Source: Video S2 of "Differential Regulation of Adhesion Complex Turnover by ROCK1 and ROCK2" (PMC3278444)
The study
The authors use RNA interference to deplete either of two related kinases, ROCK1 or ROCK2, in human epidermal keratinocytes, and examine adhesion complexes (the integrin-based sites where cells attach to extracellular matrix) and cell migration.

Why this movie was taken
It is one of three representative movies, for control, ROCK1-knockdown and ROCK2-knockdown cells. This one is the ROCK1 knockdown: HaCaT keratinocytes stably expressing shRNA against ROCK1, transiently transfected with mRFP-paxillin, a red fluorescent label for a protein found in adhesion complexes. Cells were plated on fibronectin-coated glass and imaged live at 37°C after 2 hours of adhesion, with a spinning disk head and a 40x oil objective. Single panel, shown in grey: brighter means more mRFP-paxillin signal. Frames are stated to be 20 s apart over 20 min, but the file has 40 frames, about 13 min at that interval, so the exact time span is unsure. No clock or scale bar is printed.

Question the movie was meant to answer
How do paxillin-labelled adhesion structures behave over time in a ROCK1-depleted cell, and does this differ from control cells?

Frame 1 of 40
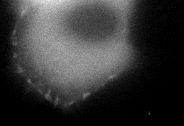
This HaCaT keratinocyte is holding fibronectin through small integrin-based adhesions at its margin, about two hours after plating. Integrins grip the matrix outside, and inside they recruit talin, vinculin and paxillin, a scaffold that exchanges between adhesions and the cytosol. The mRFP-paxillin shows both pools: a diffuse cytoplasmic haze, strongest where the cell is probably thickest, and brighter spots where paxillin is concentrated at adhesions. The dark oval is the nucleus, which largely excludes the protein.

In other cells, new adhesions form under a protruding edge, then either disassemble within minutes or mature as actomyosin organises actin around them. In HaCaT lines of the same name, ROCK1 knockdown lowered myosin light-chain phosphorylation and left ROCK2 levels unchanged, whereas ROCK2 knockdown did not lower that phosphorylation (PMC2780731). With ROCK1 depleted, the movie asks whether adhesions still assemble, mature, slide and dissolve normally.

At this moment the adhesions line a thin, dim rim along one side and around the pointed corner, mostly as short dots and small clusters. Along the straighter side beyond the corner, a few elongated ones lie nearly parallel to the edge, perhaps where a peripheral actin bundle tensions it. None is resolvable under the cell body, though cytoplasmic haze could hide them. One frame cannot show turnover or any difference from control.

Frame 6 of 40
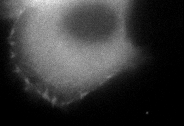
Over this interval, nominally about 100 s, the ROCK1-depleted keratinocyte keeps almost all of its edge adhesions while unanchored parts of the cell push outward on both sides. The paxillin dots and clusters along the thin rim and at the corner keep their order and spacing. Their small common shift matches that of the isolated speck outside the cell, so it is probably stage drift, and the adhesions are neither sliding nor being carried by an advancing edge. Individual paxillin molecules could still be exchanging with the cytosol, which steady brightness cannot reveal.

Remodelling is modest: the compact patch on the straight side near the corner becomes dimmer and less compact, which could mean paxillin loss or a slight focus change.

The largest change is at the upper end of the rim, where a blurred, paxillin-containing lobe outside the adhesion line about doubles in brightness by frame 6, while the main cytoplasm does not brighten. Beside the nucleus, a second blurred bulge extends outward against the drift. Neither has resolvable adhesions beneath it, so both are probably thick, unattached protrusions, perhaps blebs or ruffles. Without the control, their dependence on ROCK1 loss is unknown.

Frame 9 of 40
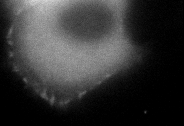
The ROCK1-depleted keratinocyte keeps its grip on fibronectin while the cell body above it rearranges. Once the drift shown by the outside speck is discounted, nearly every paxillin site along the rim and around the corner stays in place, so these adhesions are neither sliding inward nor being replaced by new ones ahead of them. The patch on the straight side remains distinct, so its earlier dimming was probably a fluctuation rather than disassembly. One cluster midway down the rim looks fainter, too small a change to call turnover.

The clearest change is at the upper end of the rim, where a blurred, paxillin-containing lobe outside the adhesion line fades away, mostly after frame 7. Its loss runs against the drift, so it probably withdrew or lifted out of focus, as a bleb or ruffle not anchored to matrix would. The nucleus also moves slightly further than the drift, in the direction of that rim, consistent with internal forces shifting the cell body over stationary attachments. The bulge beside the nucleus persists.

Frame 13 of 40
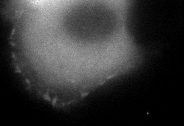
The ROCK1-depleted keratinocyte still holds the same attachments, though some lose paxillin while its unanchored parts keep changing shape. The rim adhesions and the larger corner clusters move only with the outside speck, so about four more frames pass without sliding. Between the mid-rim cluster and the corner, however, the main dot dims by about a quarter, and a weaker patch just outside it falls close to background by frame 12, then begins to recover. The cytoplasm and the outside speck do not dim with them, so this is probably local paxillin loss, with the anchor point left in place.

At the upper end of the rim, a blurred, paxillin-containing lobe returns outside the adhesion line in the last two frames. Its earlier fading was therefore probably one phase of repeated extension and withdrawal, as with a ruffle or bleb. The nucleus does not continue its move toward the rim and recovers only a little of it, so sustained migration has not begun.

A paxillin spot inside the corner, under the edge of the haze, sharpens by frame 13 and keeps its place relative to the edge sites. It could be a new adhesion, one newly exposed as the cytoplasm above thins, or a cytoplasmic particle.

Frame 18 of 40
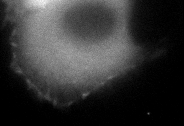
The ROCK1-depleted keratinocyte now redistributes paxillin among its edge sites without moving them. The corner clusters lose more than a third of their contrast between frames 15 and 18, about a minute, while the patch on the straight side brightens by about half from frame 13. Opposite changes in neighbouring sites cannot come from focus or bleaching alone, so paxillin is probably leaving some adhesions and being recruited to another. The highest rim adhesion also dims.

Between the mid-rim cluster and the corner, paxillin that was in separate dots becomes a nearly continuous narrow band by frame 18, partly just outside the older clusters. A partial line appeared in frame 15 and blurred again, so the band could be an edge ruffle; persistence would favour nascent adhesions. The spot inside the corner stays in place and distinct throughout, consistent with a small adhesion under the cell body.

From about frame 15, the bulge beside the nucleus extends a thin, streaky sheet outward, perhaps a ruffling lamellipodium; that fits this better than a bleb. The lobe at the upper rim draws back, then spreads again with a ragged margin by frame 18. The nucleus shifts slightly, toward the rim and away from the corner.

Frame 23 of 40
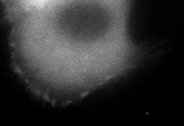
The ROCK1-depleted keratinocyte shifts its nucleus and some surrounding cytoplasm toward the adhesive rim while its attachments stay put. Between frames 18 and 23 the nucleus moves several times further than the outside speck, about a tenth of its own width beyond the drift, whereas the mid-rim cluster, corner and straight-side adhesions move roughly with the speck. Cytoskeletal forces are probably moving the cell's contents over fixed anchors. The rim itself does not advance, so this is not yet migration.

The narrow paxillin band breaks into separate dots from about frame 20, without a new adhesion row ahead of it. It was therefore probably a transient ruffle or short-lived nascent adhesions. The spot inside the corner also fades by about frame 21, after at least eight frames in one place, so if it was an adhesion it was short-lived. Along the rim, paxillin loss is selective: the highest adhesion and the dot nearest the mid-rim cluster dim, while that cluster and the dot between them keep their contrast. The straight-side patch keeps its length.

On the opposite side, thick cytoplasm at the bulge thins while faint, nearly parallel streaks remain outside it. These may be ribs in a thin lamella or retraction fibres; none ends in a clear adhesion.

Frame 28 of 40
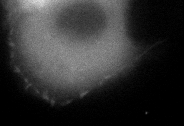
The ROCK1-depleted keratinocyte rearranges its thin sheet beside the nucleus while its contents keep moving, more slowly, toward the adhesive rim. The sheet's several parallel streaks give way, by about frame 25 and most clearly in frames 27 and 28, to one dominant curved line continuous with the straight side. This could be a retraction fibre or the folded edge of a lamella; no bright adhesion marks its tip. The nucleus again moves further toward the rim than the outside speck, but the cell-body edge behind it does not follow and the rim does not advance. The nucleus is therefore being repositioned inside a cell whose outline is nearly still.

Between the mid-rim cluster and the corner, a short paxillin streak becomes distinct in frame 26, slightly outside the older dots, and persists through frame 28. Paxillin had been concentrated at the same place until about frame 22, so this is probably re-recruitment to a site that had dimmed rather than a wholly new adhesion. It does show that paxillin can still gather locally after ROCK1 depletion. The neighbouring clusters and the straight-side patch remain anchored, although the highest rim adhesion stays weak, so turnover is local rather than a replacement of the whole row.

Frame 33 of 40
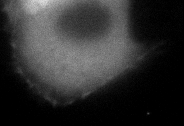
The ROCK1-depleted keratinocyte is probably losing paxillin from several edge adhesions, though their positions still hold. The short streak between the mid-rim cluster and the corner stays distinct to about frame 30 and weakens from frame 31, so this bout of paxillin recruitment lasted about 100 s or slightly longer at the nominal interval. The corner dots and straight-side patch also dim, mainly in frames 32 and 33, and the highest rim adhesion is nearly lost, all without sliding relative to the outside speck. The speck and the diffuse cytoplasmic paxillin barely change over these frames, so focus or bleaching alone does not easily explain the dimming. The mid-rim cluster and the dot two places above it weaken less, so disassembly is uneven.

The thin sheet beside the nucleus has not collapsed: from about frame 29 a second streak joins the single line to form a faint wedge, favouring a lamella that folds and re-spreads. The upper-rim lobe reaches further down the rim around frames 30 and 31, then partly withdraws. The nucleus moves closest to the rim at frame 31, about a fifth of its width from where it started, then turns back. At frame 33 most of that displacement remains, so the approach was a real repositioning over fixed anchors.

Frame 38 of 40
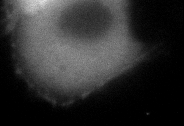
The ROCK1-depleted keratinocyte still keeps its main anchorage, though its adhesions are now generally weak. The corner signal beside the older clusters is nearly lost in frame 36, then reappears in frames 37 and 38 as a faint curved line. The older corner clusters and the straight-side patch stay dim as it returns, so paxillin levels at individual sites change partly independently. The dots between the mid-rim cluster and the corner become indistinct. The long-lived rim dot above the mid-rim cluster drops abruptly at frame 35, when the outside speck dims too, so slight defocus contributes to this step. Nothing slides inward beyond the drift.

At the upper rim, the lobe spreads outward and along the edge in frames 37 and 38, its ragged finger separated from the cell body by a darker gap. That favours a ruffle over a rounded bleb. On the opposite side, cytoplasm fills the base of the wedge while its outer streaks become less distinct, so thicker cytoplasm is probably entering the lamella. No adhesion forms beneath either protrusion. The nucleus continues back from the rim, about halfway to its starting place, again over stationary adhesions.

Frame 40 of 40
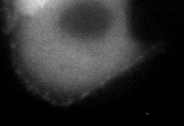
The ROCK1-depleted keratinocyte ends the movie attached at much the same sites, but most of them now hold less paxillin. The corner line is still visible, strongest in frame 39. The straight-side patch remains a short streak along the edge, in its original place and about its original length, but with little more than half its starting contrast. The mid-rim cluster dims while a dot higher on the rim sharpens, but two frames cannot separate turnover from flicker.

Thick cytoplasm withdraws slightly from the wedge's base as its outer streaks return, so the filling was not sustained. The upper-rim lobe remains with its finger slightly fainter, as a ruffle might. A small paxillin-poor spot in the cytoplasm, perhaps a vesicle, keeps its place below the nucleus.

Across this movie, the ROCK1-depleted cell keeps adhesion positions for many minutes while paxillin is gained briefly and lost unevenly at individual sites, with no sustained rim advance. Some decline is probably bleaching and late defocus, but sites dim at different times, so some is probably true paxillin loss. Whether this is unusual requires the control, and residual ROCK1 or ROCK2 may contribute.

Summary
This keratinocyte grips fibronectin through integrin adhesions at its margin, where paxillin is concentrated against a diffuse cytoplasmic pool. At 20 s per frame, frames 1–13 (0–4:00) show dots and clusters holding their places relative to the outside speck. Around frame 18 (5:40), paxillin forms a narrow band between mid-rim and corner, the corner clusters dim and the straight-side patch brightens; the band breaks up by frame 23 (7:20). A short streak, at a site that had already held paxillin, is distinct in frames 26–30 (8:20–9:40) and then fades.

Positions are largely kept, but by frame 40 (13:00) the edge sites have typically lost about 40% of their contrast, against roughly 20% for the cytoplasm. The highest rim adhesion declines from about frame 10, while the dot below it holds until about frame 34. This uneven timing points to local paxillin loss on top of bleaching, with slight defocus from frame 35.

The unanchored parts move more: the upper-rim lobe comes and goes, and from about frame 15 (4:40) the bulge becomes a streaked wedge. The rim does not advance steadily. Times would lengthen if the file spans 20 min.

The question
Answered in part for this cell, and only by example for the comparison. After ROCK1 knockdown, paxillin-labelled adhesions are mostly short, peripheral and long-lived in position, without clear inward sliding (frames 1, 9 and 23). Turnover is mostly gain and loss of paxillin at existing sites, as in the streak, plus a spot inside the corner that is clear around frames 10–20. The straight-side patch persists without lengthening.

In the control movie, adhesions also keep their places and their edge sites lose a similar share of contrast, so neither persistence nor dimming sets this cell apart. The control differs in having adhesions further inside the margin and in gaining new, distinct ones under a protruding edge by the second half. The ROCK2-knockdown movie shows larger adhesions that fade less. With one movie per condition and saturated cytoplasm in the other two, these are not measured effects of knockdown. In HaCaT lines of the same name, ROCK1 depletion reduced light-chain phosphorylation and adhesion to fibronectin, but no difference in adhesion-complex size was noted after one hour (PMC2780731). In U2OS cells, partial ROCK inhibition shortened adhesion lifetime (PMC3726642), which is compatible with the losses here but not shown by them.

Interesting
1. The nucleus moves toward the adhesive rim from about frame 16, reaches about a fifth of its width from its start at frame 31 (10:00), and has returned about halfway by frame 40. Actomyosin or microtubule forces may reposition it over fixed anchors; both contribute to nuclear oscillation in glioma cells (PMC3972233). Fairly sure of movement, unsure of cause. Test: track a DNA label with actin or microtubules, with blebbistatin or dynein inhibition.

2. The wedge extends well beyond the original bulge, yet its streaks end in no visible adhesion (frames 15–40). It could be a weakly attached lamella or retraction fibres. Fairly sure of the extension, unsure of its identity. Test: TIRF of paxillin with labelled actin and membrane.

3. The cytoplasm near the upper edge becomes brighter relative to the rest of the cell while edge adhesions dim (frames 1, 33 and 40). The cell may be thickening there, paxillin may be redistributing, or a neighbour may overlap. Low confidence, because the region is cut off by the field. Test: z-stacks with a soluble volume marker, a bleaching correction and a wider field.

